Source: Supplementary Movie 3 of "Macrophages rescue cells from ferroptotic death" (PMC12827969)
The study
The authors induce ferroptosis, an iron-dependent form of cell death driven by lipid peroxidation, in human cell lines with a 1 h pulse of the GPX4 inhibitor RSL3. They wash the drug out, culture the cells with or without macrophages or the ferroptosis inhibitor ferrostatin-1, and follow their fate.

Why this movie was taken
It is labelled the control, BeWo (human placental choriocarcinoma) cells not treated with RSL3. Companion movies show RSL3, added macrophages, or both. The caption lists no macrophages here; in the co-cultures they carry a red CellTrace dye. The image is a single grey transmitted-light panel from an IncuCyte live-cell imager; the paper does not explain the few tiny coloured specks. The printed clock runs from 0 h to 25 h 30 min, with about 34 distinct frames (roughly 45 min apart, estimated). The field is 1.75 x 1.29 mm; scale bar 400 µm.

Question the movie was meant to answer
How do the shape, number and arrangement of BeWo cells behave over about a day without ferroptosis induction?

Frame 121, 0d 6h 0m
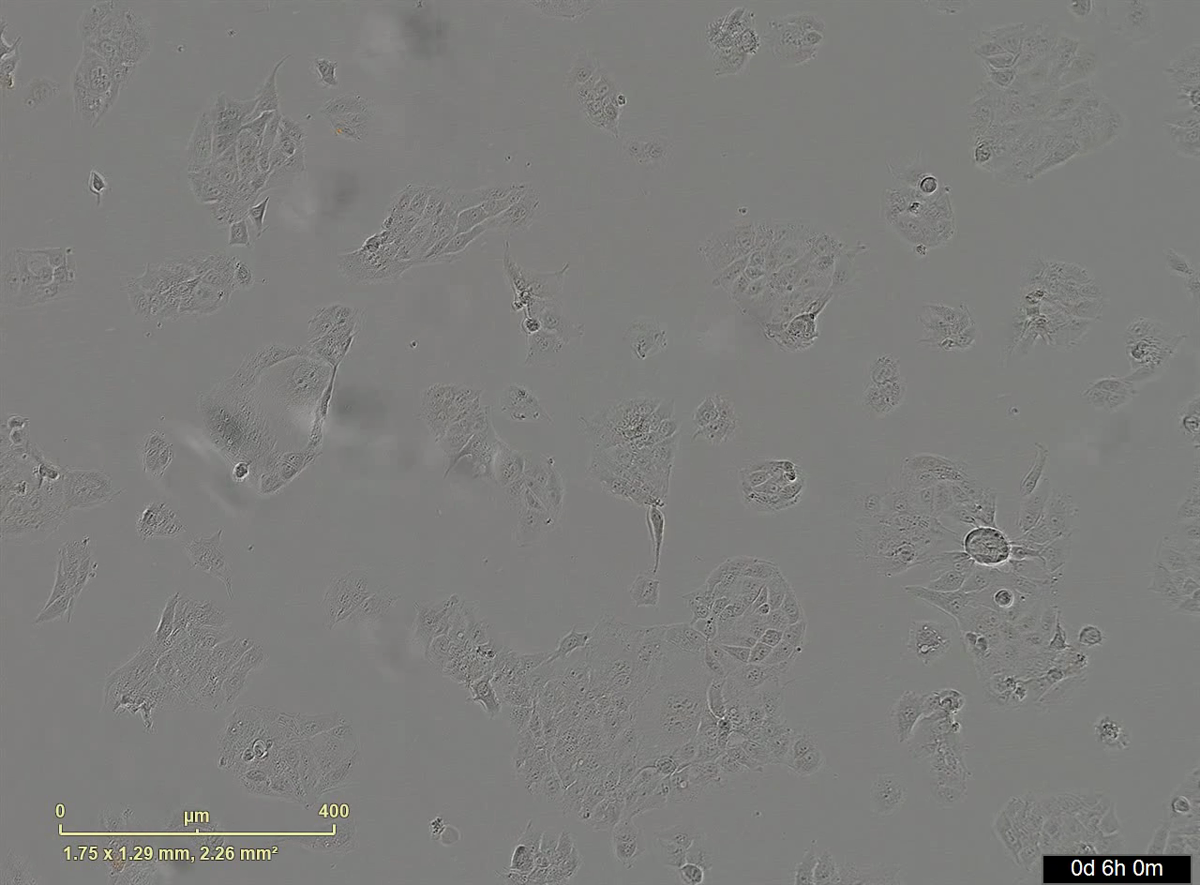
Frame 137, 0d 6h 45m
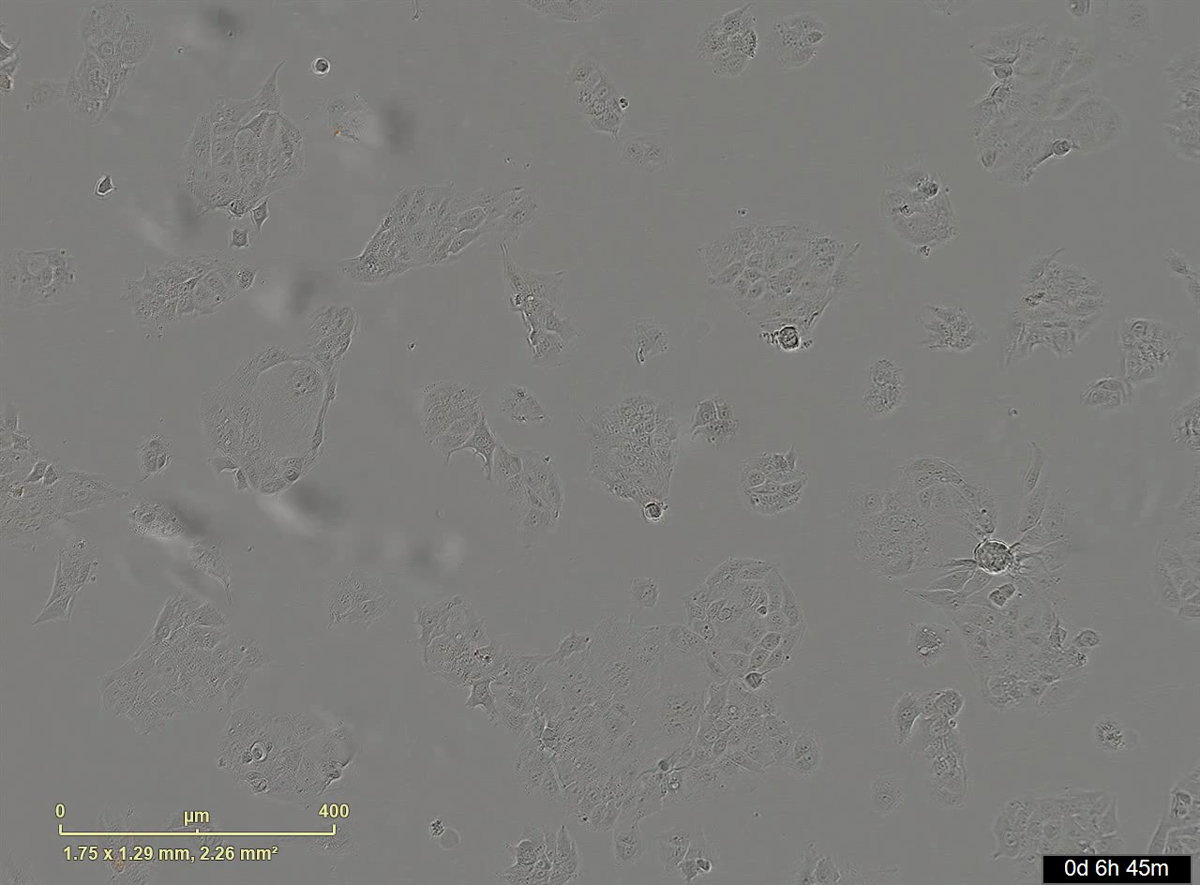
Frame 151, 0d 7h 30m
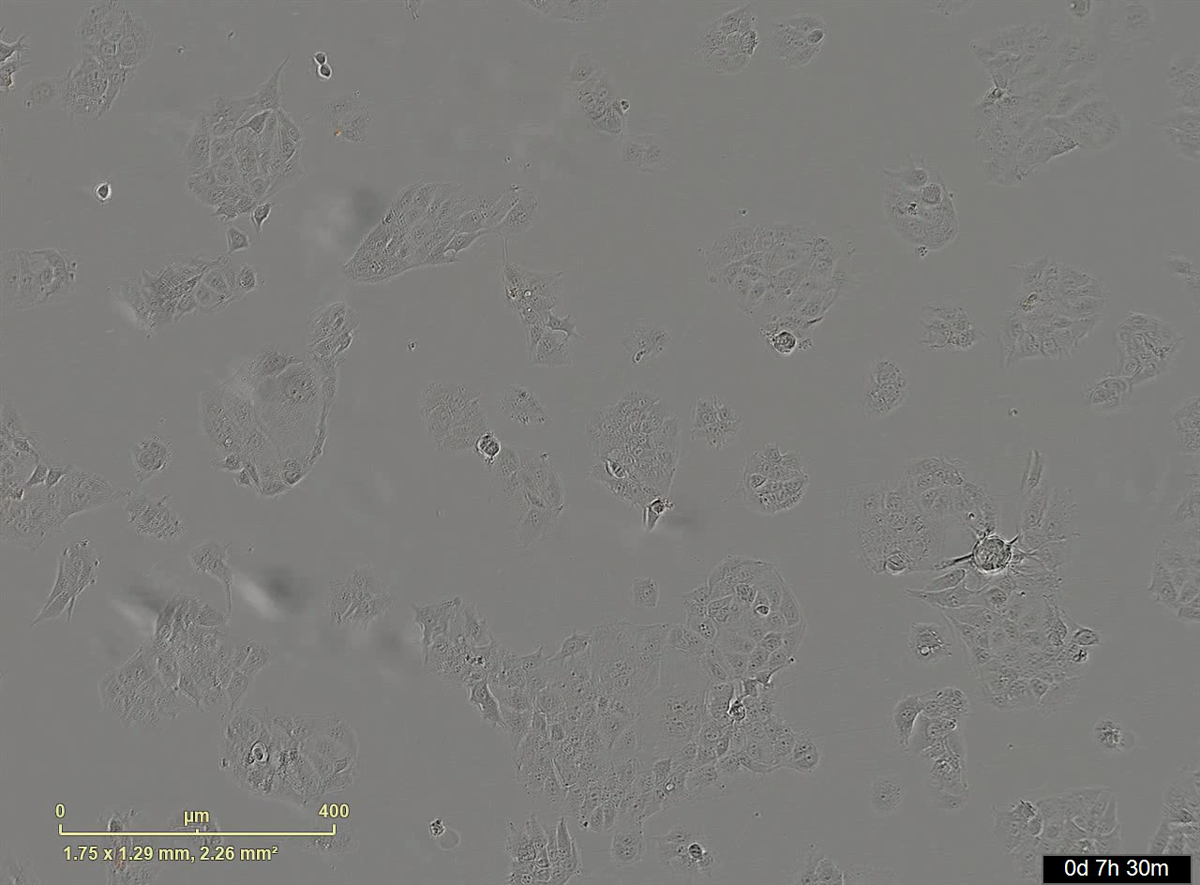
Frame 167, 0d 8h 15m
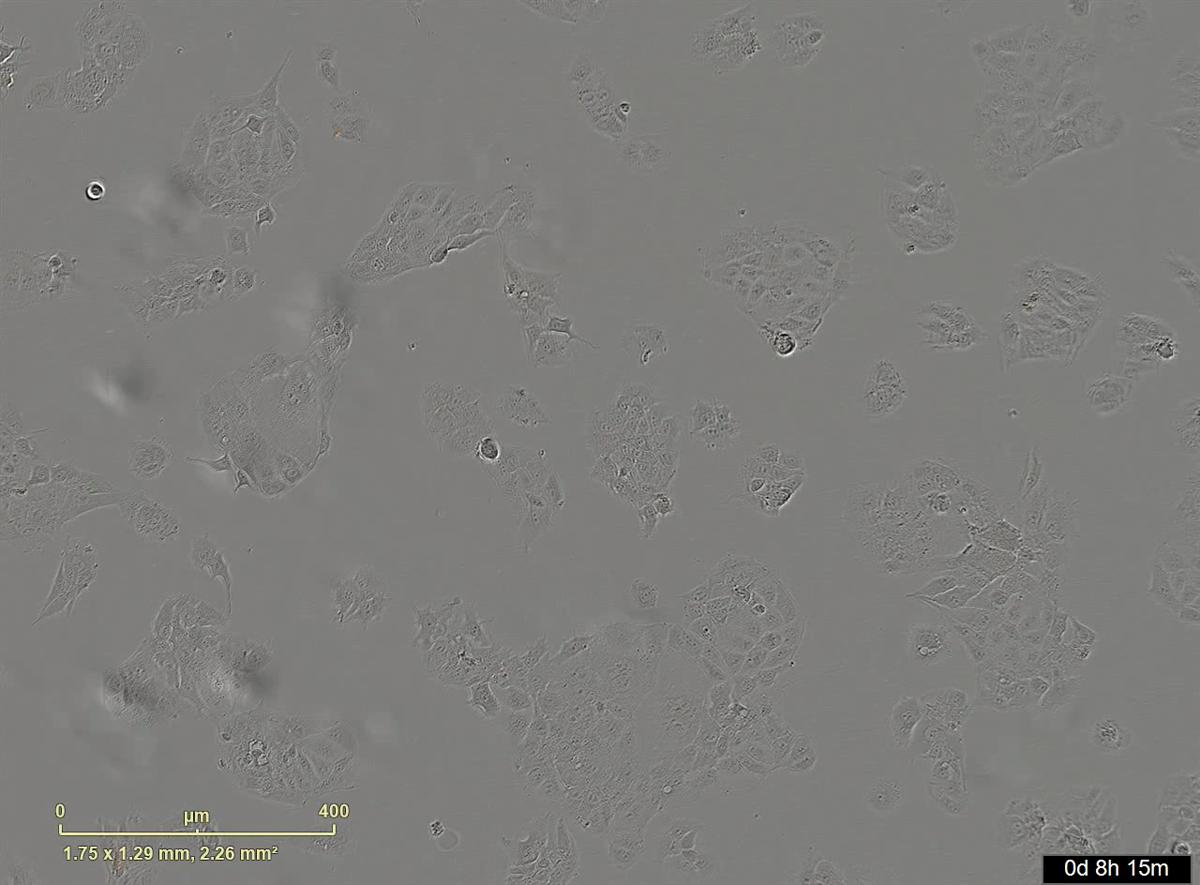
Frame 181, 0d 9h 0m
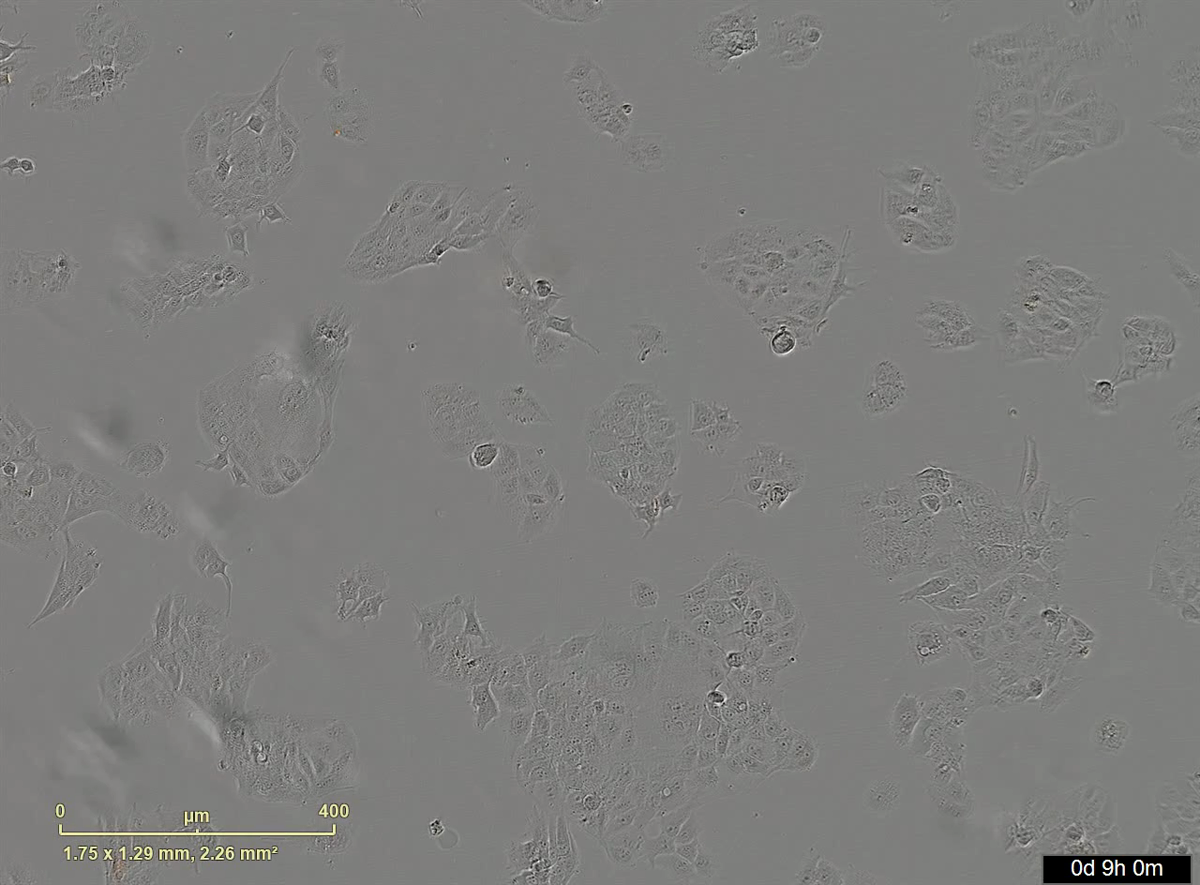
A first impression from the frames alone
Giant cell rounds, forms two flat halves, then loses the border: candidate failed cytokinesis. Seen: a granular sheet becomes a sphere about 55-65 µm wide with radial tethers (6 h-7 h 30 min), respreads by 8 h 15 min as two halves with a sharp border, and the border is gone by 9 h 45 min. Earlier notes describe two patches of nucleolus-like spots in one sheet afterwards. Known: furrow regression yields binucleate cells, and BeWo can fuse, although spontaneous fusion is usually low. Inference: furrow regression in an already polyploid cell fits best. This would be a non-fusion route to multinucleate trophoblast-like cells in untreated culture.

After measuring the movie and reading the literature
Giant placental cancer cell apparently fails to divide
In an untreated dish, one unusually large placental cancer cell rounds up as if to divide, spreads back out as two halves, and then loses the visible line between them over about four hours, which suggests, without proving it, that the division failed.

The limits come first: this is one completed event (1 cell, 1 movie), with no DNA or membrane label, sampled every 45 min. My automatic test of border loss missed a control border the eye could see, so an unseen membrane is not excluded.

BeWo cells model the placental cells that fuse into a multinucleate layer, so large multinucleate BeWo cells are commonly read as fusion products. Here one giant cell seems to try to divide and fail.

For five hours it is a flat sheet with one cluster of 12-16 nucleolus-like spots. By 6 h it has pulled in to a tethered sphere, and it is round in three consecutive images to 7.5 h. Its inner edge is 45-50 µm across, against 20 µm for one ordinary rounded neighbour, roughly ten times the volume. At 8.25 h it has respread as two halves with a sharp border about 80 µm long.

The first reader had the border gone by 9 h 45 min. Averaged frames show a slower loss: half is sharp at 9 h, a stub persists on the right edge at 11.25 h and shrinks at 12 h, and nothing is seen from 12.75 h. Two spot patches then lie in an apparently single sheet to 25.5 h, with spots bridging the old border on the right.

A border that recedes from one side favours regression of an incomplete furrow, at about 60%. A second giant cell in the movie loses its nucleoli, rounds at 22.5 h and shows plate-like bars, unresolved at the end. A large division in Movie 6 kept a line visible by eye between its daughters.

Several results go the other way. The patches stay about 35 µm apart at 13.5 and 25.5 h rather than converging. Spot number does not rise. No chromosome plate is resolved in this sphere. A 56 µm sphere in Movie 6 never divides. Of four large roundings followed, only this one lost a border, and no full repeat was found in Movies 4-7. Two flattened daughters (about 25%) or re-fused sisters (about 8%) remain possible.

The source paper's passages read, Fig. 3 and the supplement text do not mention it; Fig. 3 skips these hours. The mechanism is established: furrow reversal makes multinucleate sarcoma cells and binucleate human hepatocytes. What is left as new is a probable case in BeWo, in a cell already giant. A two-colour, nuclear-labelled BeWo movie at a few minutes' interval would settle it.

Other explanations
1. Completed division, with the membrane unseen after the daughters flattened (about 25%). For: the filter missed a control border that the eye could see; the two patches stay about 35 µm apart at 13.5 and 25.5 h. Against: the border recedes as a one-sided stub, and spots lie across its former line on the right.

2. Division followed by re-fusion of sisters (about 8%). For: BeWo can fuse (established), and sister re-fusion is reported elsewhere. Untested here; no membrane or cytoplasmic marker.

3. Rounding or contraction of a multinucleate sheet without mitosis, the line being a fold (about 6%). For: a Movie 6 sphere rounds and never divides. Against: one cluster replaced by two patches, two halves.

4. Imaging artefact or floating object (about 1%). Against: tethers, the sheet vanishes as the sphere forms, neighbours in focus, no splice.

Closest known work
Nearest opened: PMC2669054, live imaging of two untreated myxofibrosarcoma lines; constriction stops and reverses, giving multinucleate cells (83 and 16 multinucleations against 342 and 70 normal divisions). Same process and outcome with far more events; differs in tumour type. What is left as new is only the cell type, BeWo, and the large size of the cell before the attempt, in one unlabelled event.

PMC11090133 (opened): human hepatocyte organoids, late furrow regression in 5-8% of M phases, polyploid cells re-entering M phase. Same mechanism, with membrane markers.

PMC9957731 (opened): polyploid giant cancer cells tracked live, karyokinesis without cytokinesis; ovarian cancer organoids.

PMC10858565 (opened): multi-daughter divisions followed by fusion of daughters; supports rival 2 as a known kind.

PMC3261872 (abstract only): two-colour BeWo fusion assay. PMC8446284 (abstract only): polyploid extravillous trophoblast.

No paper found in checks or 37 shows cytokinesis failure live in BeWo; the search covered titles and abstracts only.

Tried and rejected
Line filter as a test of border loss: failed its positive control on Movie 6.

Patch convergence: my first impression of two patches closing up is not borne out by the profile (about 35 µm apart at 13.5 and 25.5 h); only bridging spots on one side are seen.

Nucleolus count as a proxy for DNA doubling: 12-16 before, 11-18 from 12 h; no clear rise.

The vacuole-ringed giant body at about (270, 423) is a separate cell that gains vacuoles and does not divide. A large sphere in Movie 5 looks like an RSL3 blister. The 56 µm sphere in Movie 6 never divides; a persistent rounded cell in Movie 6 ends in debris.

